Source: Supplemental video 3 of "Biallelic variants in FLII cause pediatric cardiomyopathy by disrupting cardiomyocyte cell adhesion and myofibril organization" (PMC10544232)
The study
The authors found variants in both copies of FLII, a gelsolin-family gene, in children with early-onset dilated cardiomyopathy. They introduced matching changes into zebrafish flii by CRISPR/Cas9 and examined the larval hearts.

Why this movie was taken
It is one of three high-speed recordings (Videos 2-4) of beating hearts at 120 hours postfertilization, used to measure heart rate and ventricular contractility. The genotypes compared are wild type, compound heterozygous S449fs/R1158W and homozygous R1230C. From the order used in the paper, this is probably S449fs/R1158W (family 1), but no label confirms it. The larva is anaesthetised with tricaine, treated to prevent pigmentation and mounted ventrally in agarose. Single bright-field grey panel; no fluorescent marker is imaged. Recordings were made at 150 frames/s for 10 s; the playback speed and the time span of this file are not stated. No clock or scale bar is visible in the frames supplied.

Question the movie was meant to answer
How does the ventricle of this larva beat, in rate, regularity and change of size between filling and contraction?

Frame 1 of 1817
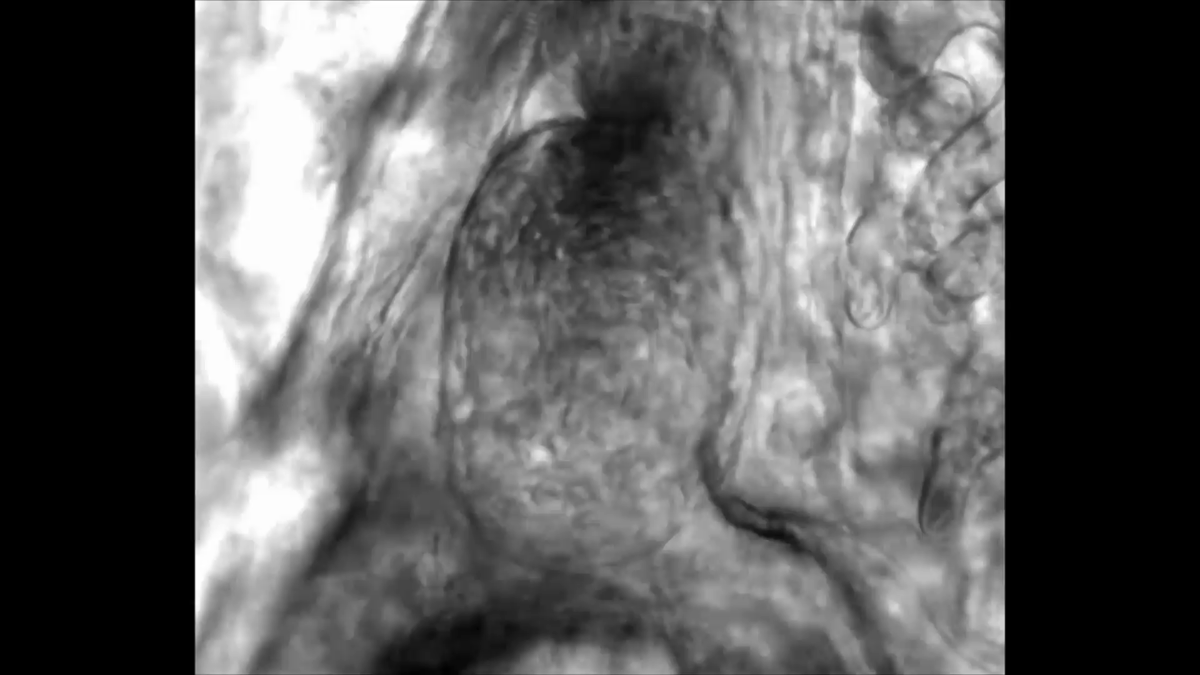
This is the heart of a 5-day zebrafish larva, a two-chambered pump in which the atrium fills the ventricle through the atrioventricular valve and the ventricle ejects into the outflow tract toward the gills. In zebrafish generally, pacemaker cells at the atrial inlet start each beat. Calcium release then lets myosin pull on actin in the cardiomyocyte sarcomeres, the wall shortens, and valves keep flow one-way. Flii belongs to the actin-binding gelsolin family, so faulty Flii could weaken the thin filaments or their anchorage and reduce the force of each beat. The recording tests this through rate, rhythm and the ventricle's change in size. Oxygen diffusing through the skin can keep larvae this young alive even when the heart pumps poorly.

The large elongated chamber in the midline is probably the ventricle, narrowing toward the darker, probable outflow region at its head end. Its wall is a thin, smoothly bowed line on one side, and the chamber looks broad and full, which suggests filling. The mottling inside could be blood cells, trabecular muscle or both. The atrium is not clearly separable, and surrounding tissue lies close, without an obviously swollen pericardial space. One frame cannot establish the phase of the beat, its strength or whether the chamber is dilated.

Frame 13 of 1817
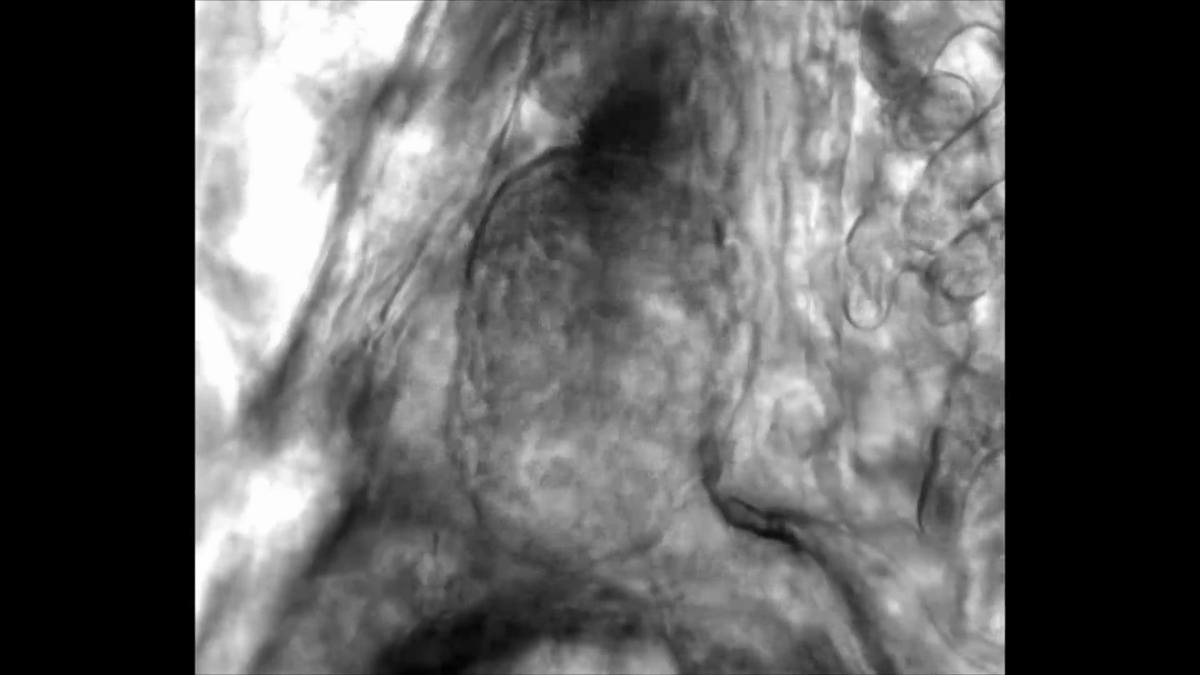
The ventricle has begun to contract, so the previous frame caught it near its fullest. Its outline holds almost steady at first. The wall at the outflow end then draws back toward the tail, and one side wall moves inward while the opposite side barely shifts. The chamber is becoming both shorter and slightly narrower, as expected when cardiomyocytes running in different directions around the wall shorten together after calcium release.

Shading inside the head end of the chamber thins, while a dark patch persists at the probable outflow. A grey, rounded bulge also encroaches on the clear space beside it. Ejected blood may be distending the outflow tract, but tissue pulled along by the wall could look similar, and no valve can be seen opening.

The inward movement is modest so far, and the chamber still looks large. Weak contraction cannot be inferred yet, because this may be only early systole and the smallest size has not been identified.

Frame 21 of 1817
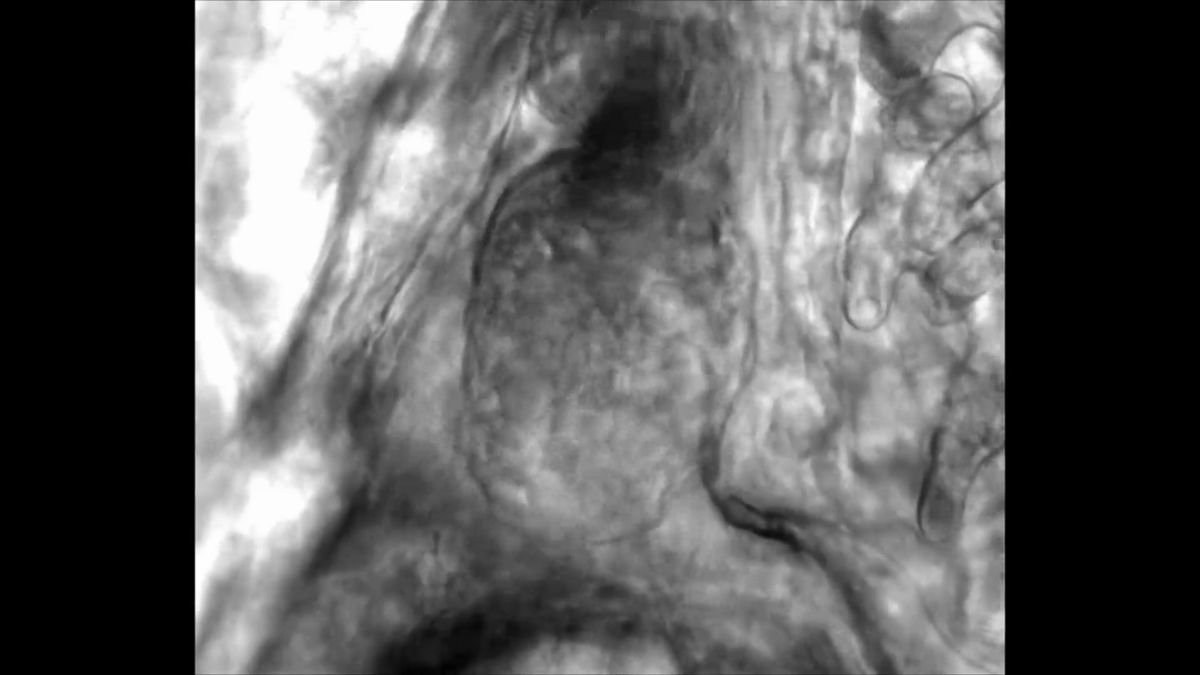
The ventricle is still in systole, and the contraction has passed from its outflow end to its tail end. The outflow wall adds only the last quarter of its tailward pull and comes to rest near frame 20, whereas the tail border, almost still until now, lifts strongly toward the head. The free side wall continues inward by a smaller amount, and the opposite side follows less far, probably because it lies against neighbouring tissue. The activation wave has presumably spread through the electrically coupled cardiomyocytes, but a passive pull from segments already contracting would look much the same.

The shading at the head end deepens and broadens below the probable outflow, and the rounded tissue beside it stays full. This fits blood pressed into the outflow tract, although a thickening or tilting muscle wall could also darken there. The mottling inside rearranges without the chamber clearing, so blood and trabecular muscle remain hard to separate.

The ventricle is now about one-seventh shorter from end to end than when full. That is a modest change, but with the tail end still moving the end-systolic size is not yet known, so it cannot be called weak contraction.

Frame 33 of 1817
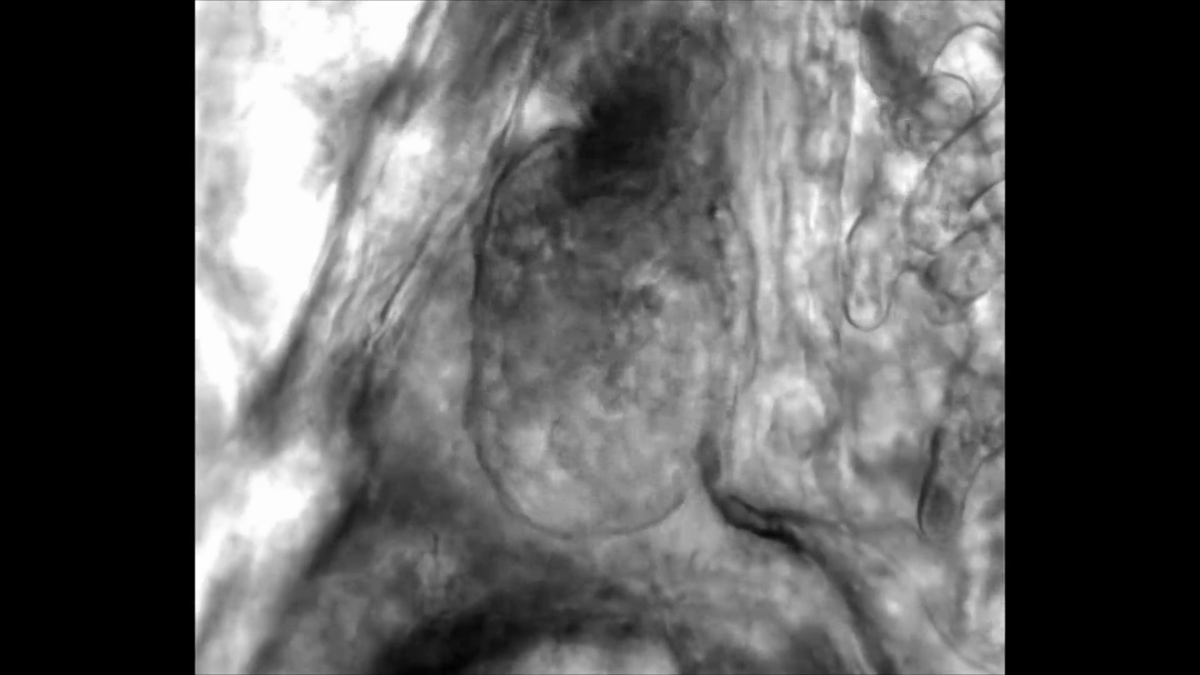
The ventricle passes from ejection into early relaxation, but its two ends do so out of step. The wall beside the outflow turns around and moves steadily headward, while the tail end keeps drawing in, covering about two-fifths of its whole travel here before it stops near frame 29 and begins to ease back. For most of this interval the end-to-end length hardly changes, so the chamber is largely shifting headward; only toward the end does it lengthen a little. The free side wall meanwhile creeps further inward in the tail half. In cardiomyocytes generally, calcium is pumped back into stores at this stage, myosin lets go of actin, and the stretched wall recoils; here the head half probably relaxes while the tail half is still shortened.

The rounded bulge beside the outflow recedes as the ventricular wall advances, reopening the clear space between them. This fits an elastic bulbus emptying toward the gills, but tissue carried by the ventricle could look the same. The head half darkens patchily, from entering blood or reoriented muscle.

At its smallest the chamber is about one-seventh shorter and narrower than when full, and its outline has lost roughly a quarter of its area. One flat view of one beat, under tricaine, cannot establish weakness.

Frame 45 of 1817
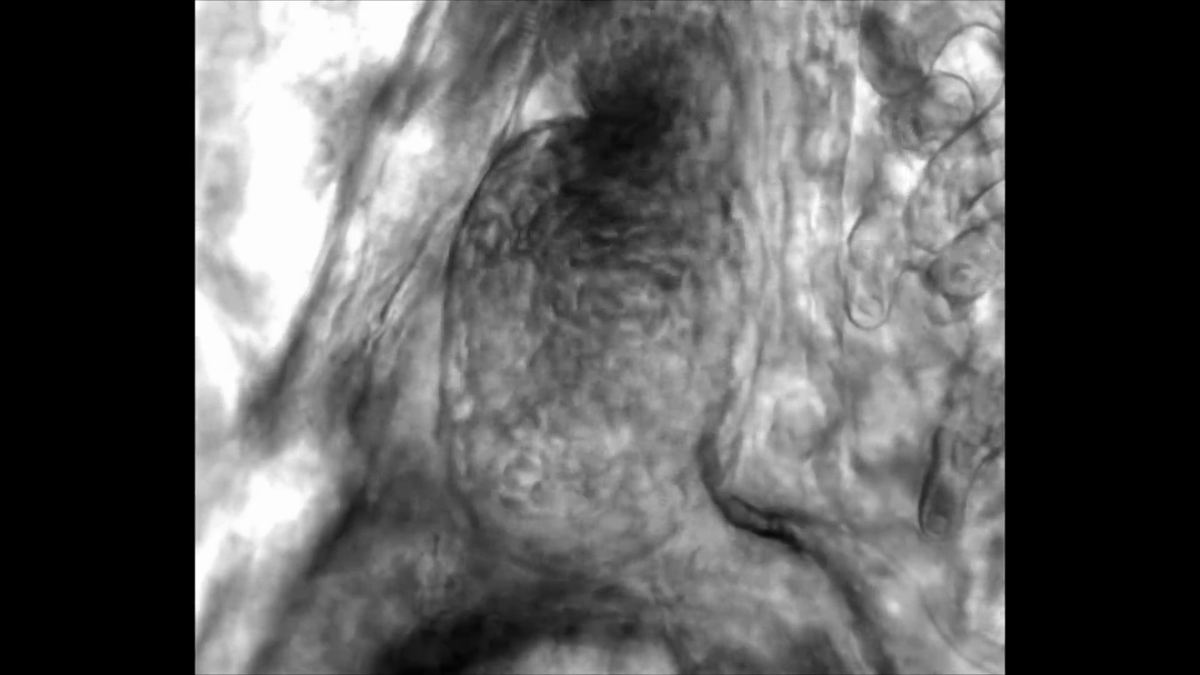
The ventricle has filled, and the last and fastest part came as a quick surge that ended only just before this frame. The tail end had already been easing back since about frame 30. Then, over some seven frames from frame 36, the free side wall swung outward and the tail end completed its return. Atrial contraction is the probable driver: in adult zebrafish most ventricular inflow comes during atrial systole (PMC5278526), and in caffeine-slowed larvae the ventricle widens little until the atrium contracts (PMC8771564). The atrium is still not separable here, so the balance between push and recoil remains a guess.

As the wall comes to rest, fine wavy bands sharpen in the head half, while bright spots along the free wall keep their places. The spots are therefore probably wall muscle. The bands appear only as the contents slow down and do not repeat the pattern of the first filled frame, so they are more likely packed blood cells than fixed trabeculae.

Since the previous frame, the chamber has grown by about an eighth in length and slightly more in width. Because changes along each axis multiply in volume, emptying is better than the outline of either axis alone suggests; one beat cannot settle contractility.

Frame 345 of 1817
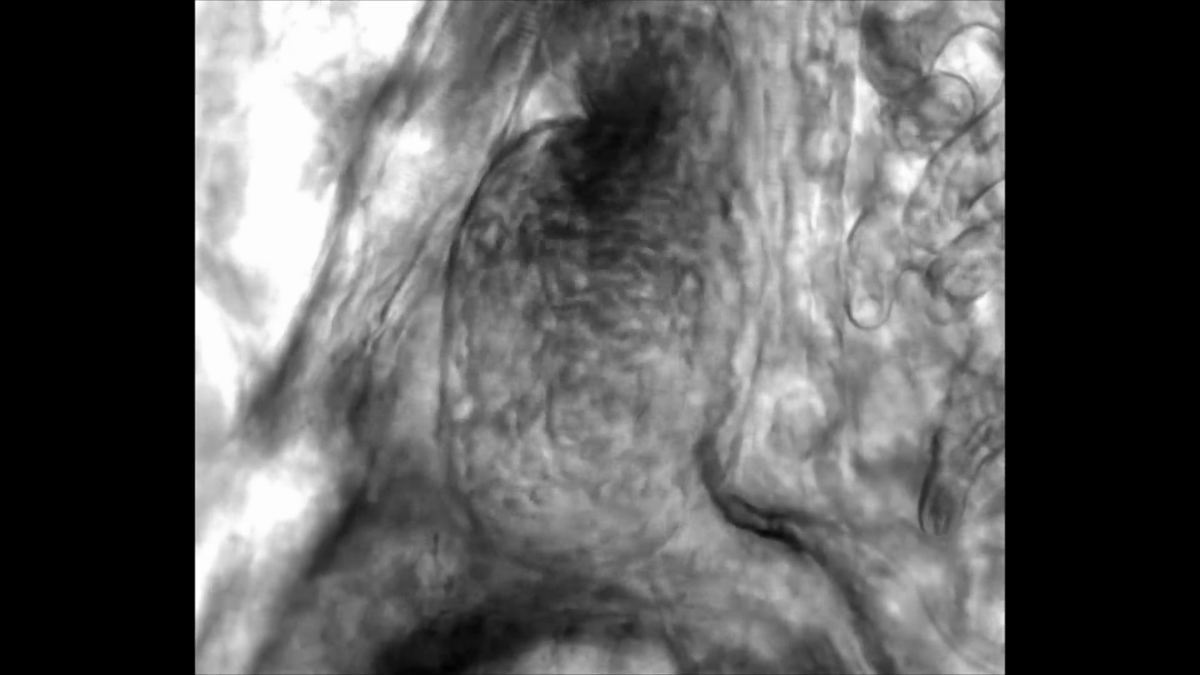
The ventricle has beaten seven more times and returned to the same filled shape, and each beat is almost exactly as long as the last: the intervals stay within about a frame of 42.7 frames. No early or late beat occurs, so the pacemaker and the conduction into the ventricle are regular, and the chamber is not enlarging. The file appears to carry one extra frame for every five recorded. If the recording ran at the stated 150 frames/s, one beat takes about 0.24 s, or roughly 250 beats/min.

The latest beat repeats the earlier sequence. The outflow end and the head half of the free wall draw in over about ten frames, the outflow end then recovers while the tail half stays narrow, and a late surge refills it. That surge probably reflects atrial contraction, with regional differences in relaxation or tethering shaping the order.

The wavy bands again differ from those of the earlier filled chambers, although the wall is back in place, and they smear out during filling. This supports packed blood cells that sharpen as flow slows. The bright spots along the free wall recur in the same places, as wall tissue should.

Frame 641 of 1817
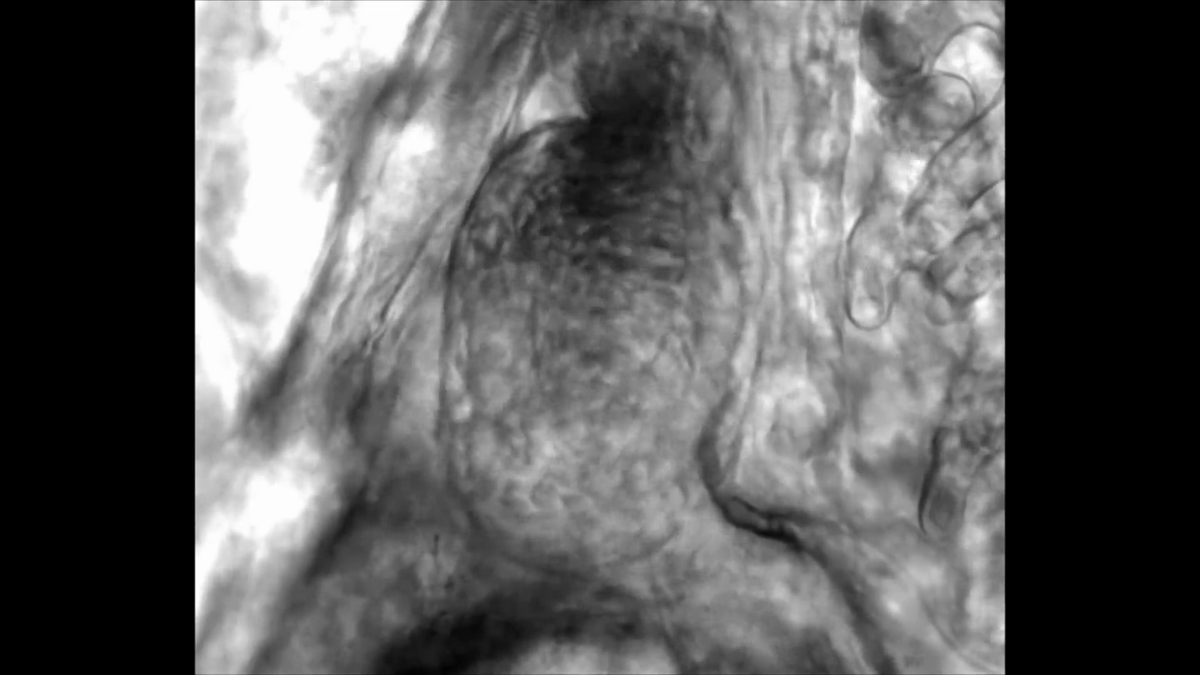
The ventricle keeps a steady, repeating beat: about seven more cycles of 42 to 43 frames return it to the same filled outline, with no early, late or dropped beat between. The pacemaker and conduction are regular, and the chamber is neither dilating nor losing its capacity to refill.

Within the latest beat, the wall stays full for the first few frames and then draws in over about ten. The chamber stays small while the outflow end recovers first, with the fastest filling in a brief late surge. Shortening is again about one-seventh along each visible axis, and the free wall's travel varies by only a few per cent from beat to beat, so this amplitude is a stable property of this heart in this preparation. In another study 5-day larvae shortened by about 25% in diameter (PMC8771564). Yet the ventricle in the companion recording listed first, probably the wild type, shortens only about as much as this one when outlined the same way. Tricaine cuts wall velocities by roughly 30% at anaesthetic doses (PMC2291041), so the modest amplitude need not come from the variants.

The mottling changes even while the filled wall holds still, which supports packed, moving blood cells. A pale patch near the opposite side persists through contraction and early relaxation in beat after beat, so it is probably a wall fold, the inlet region or locally cleared lumen.

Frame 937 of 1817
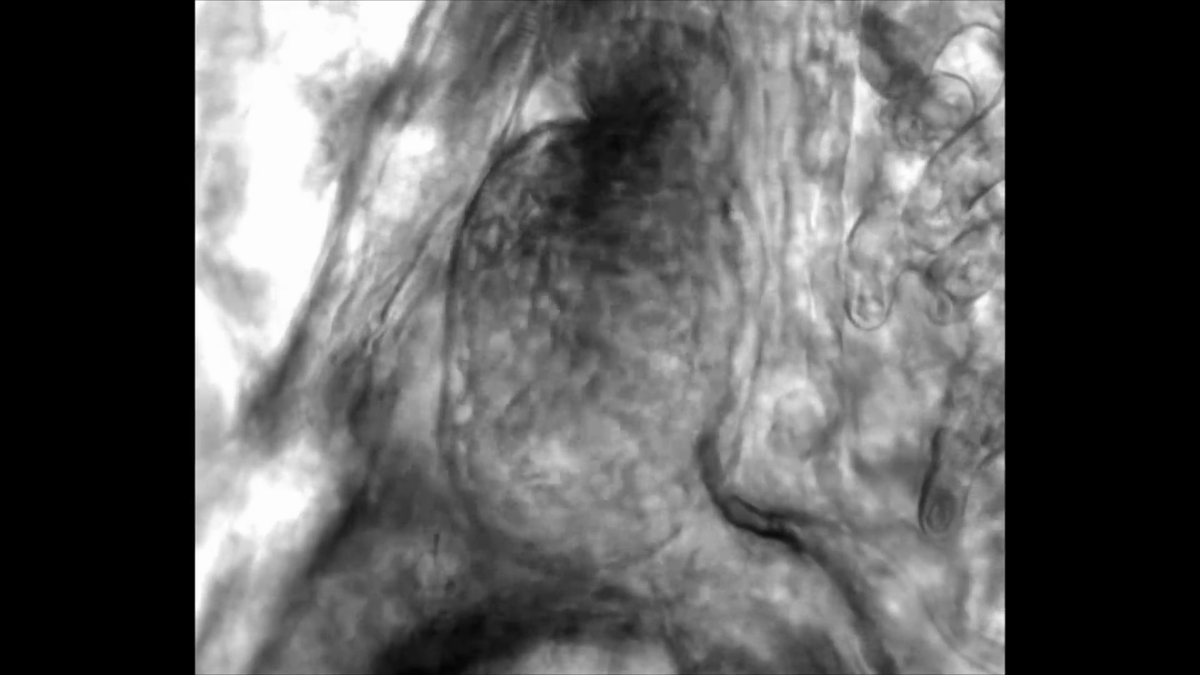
The ventricle is holding its rhythm and its reserve: about seven more regular beats of 42 to 43 frames return it to nearly the same filled outline, with no sign of progressive dilation or tiring.

The latest beat shows how the two ends divide the work. The outflow end pulls tailward first and is already moving back headward while the tail end is still drawing in; the tail reaches its limit about ten frames later, nearly a quarter of a cycle. While both ends move headward together the length barely changes, so part of the tail's travel shifts the chamber without emptying it. This is not in itself a fault: the ventricles in both companion recordings, including the probable wild type, also pull in at the outflow end first, with the tail following by a fifth to almost a third of a cycle. Late filling then restores the outline within about seven frames, fitting an atrial push.

This frame catches the chamber just as the surge ends, two or three frames earlier in the beat than the previous filled frame. The crosswise bands are weaker because the contents are still moving, as expected of blood cells rather than fixed trabeculae. The pale streak is clear while the ventricle is small and vanishes with the surge, so it is probably a fold or blood-poor lumen; a valve leaflet at the inlet is possible but unresolved.

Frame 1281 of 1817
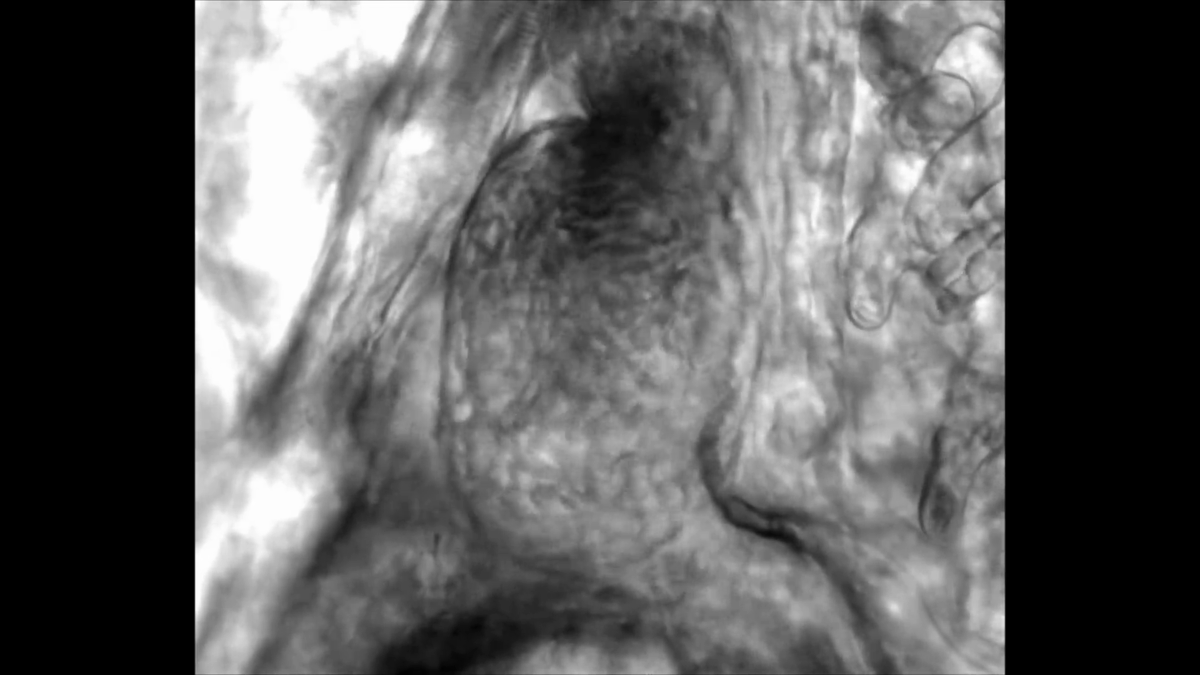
The ventricle keeps pacing steadily: about eight more beats, again 42 to 43 frames each, return it to the same filled outline, so it shows neither tiring nor progressive dilation.

In each beat the outflow end and the head half of the free wall shorten over about ten frames, roughly 60 ms, while the tail half takes about twice as long. The chamber then stays small for some two-fifths of the cycle. Nothing suggests a sluggish start, and the extent of shortening matches that of the probable wild-type companion heart closely enough that less sarcomere force cannot be inferred. The fastest refilling waits for the late surge, as in both companion recordings. Zebrafish ventricles normally depend heavily on atrial contraction (shown in adults, PMC5278526), so this timing alone is not evidence of stiffness.

During the surge the contents smear through the middle and head half, below the pale patch, while the free wall swings outward. Blood probably enters there from the atrium, although fast wall motion also blurs detail. Strong crosswise bands are present once the chamber is full and still. At this phase of the beat they have similar strength each time but a different pattern, as expected if blood cells settle afresh with every filling.

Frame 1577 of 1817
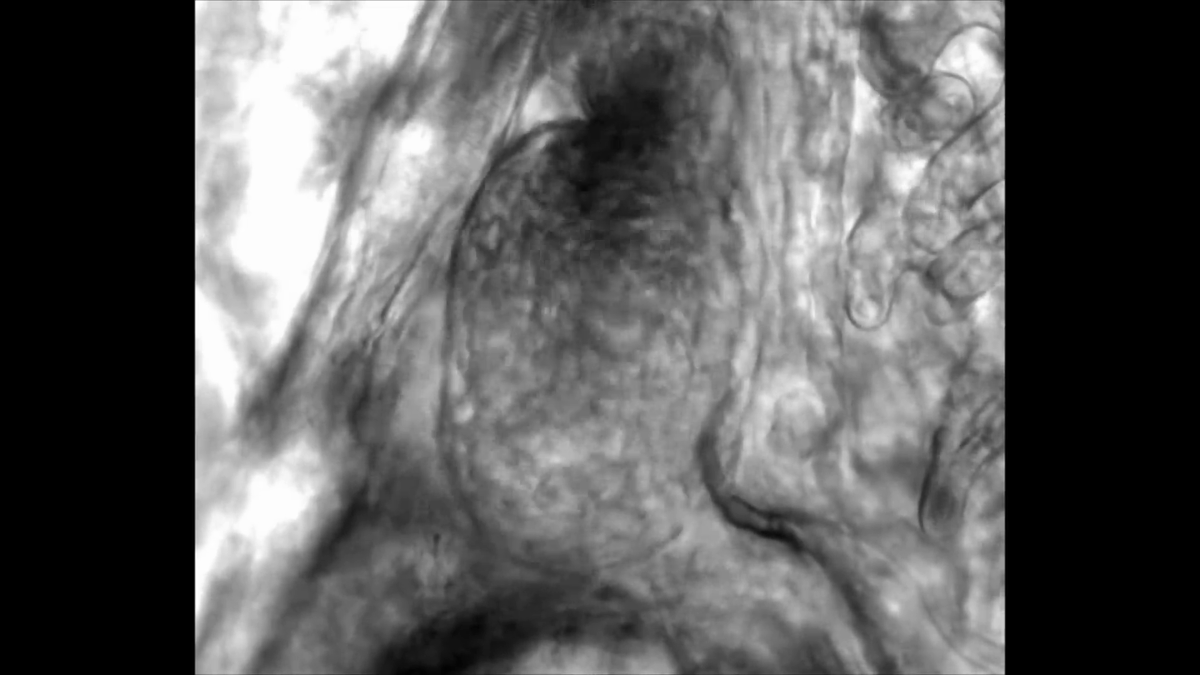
The ventricle is still pacing steadily: about seven more beats, at 42 to 43 frames each, return it to nearly the same filled outline, without tiring or dilating.

The latest beat again runs in sequence along the wall. The outflow end and the head half of the free wall do most of their inward movement within about ten frames. The tail end draws in later, more than half of its travel falling while the outflow end is returning headward, and the middle of the free wall creeps inward until the surge begins. Part of the tail movement is therefore probably chamber displacement or regional delay and not added ejection, so end-to-end timing could mislead a simple contractility measurement.

Just before the surge, a curved edge crosses the chamber between its darker head half and smoother tail half, then disappears as the wall swings outward. It may be a fold, a front between blood streams or an overlapping atrium. The tail border itself behaves like ventricle: it draws in during ejection, when an atrium should be swelling, as the atrium visibly does in one companion recording.

The crosswise bands are weaker here because the chamber is caught just as filling ends, with its blood still moving, which again favours blood over fixed trabeculae.

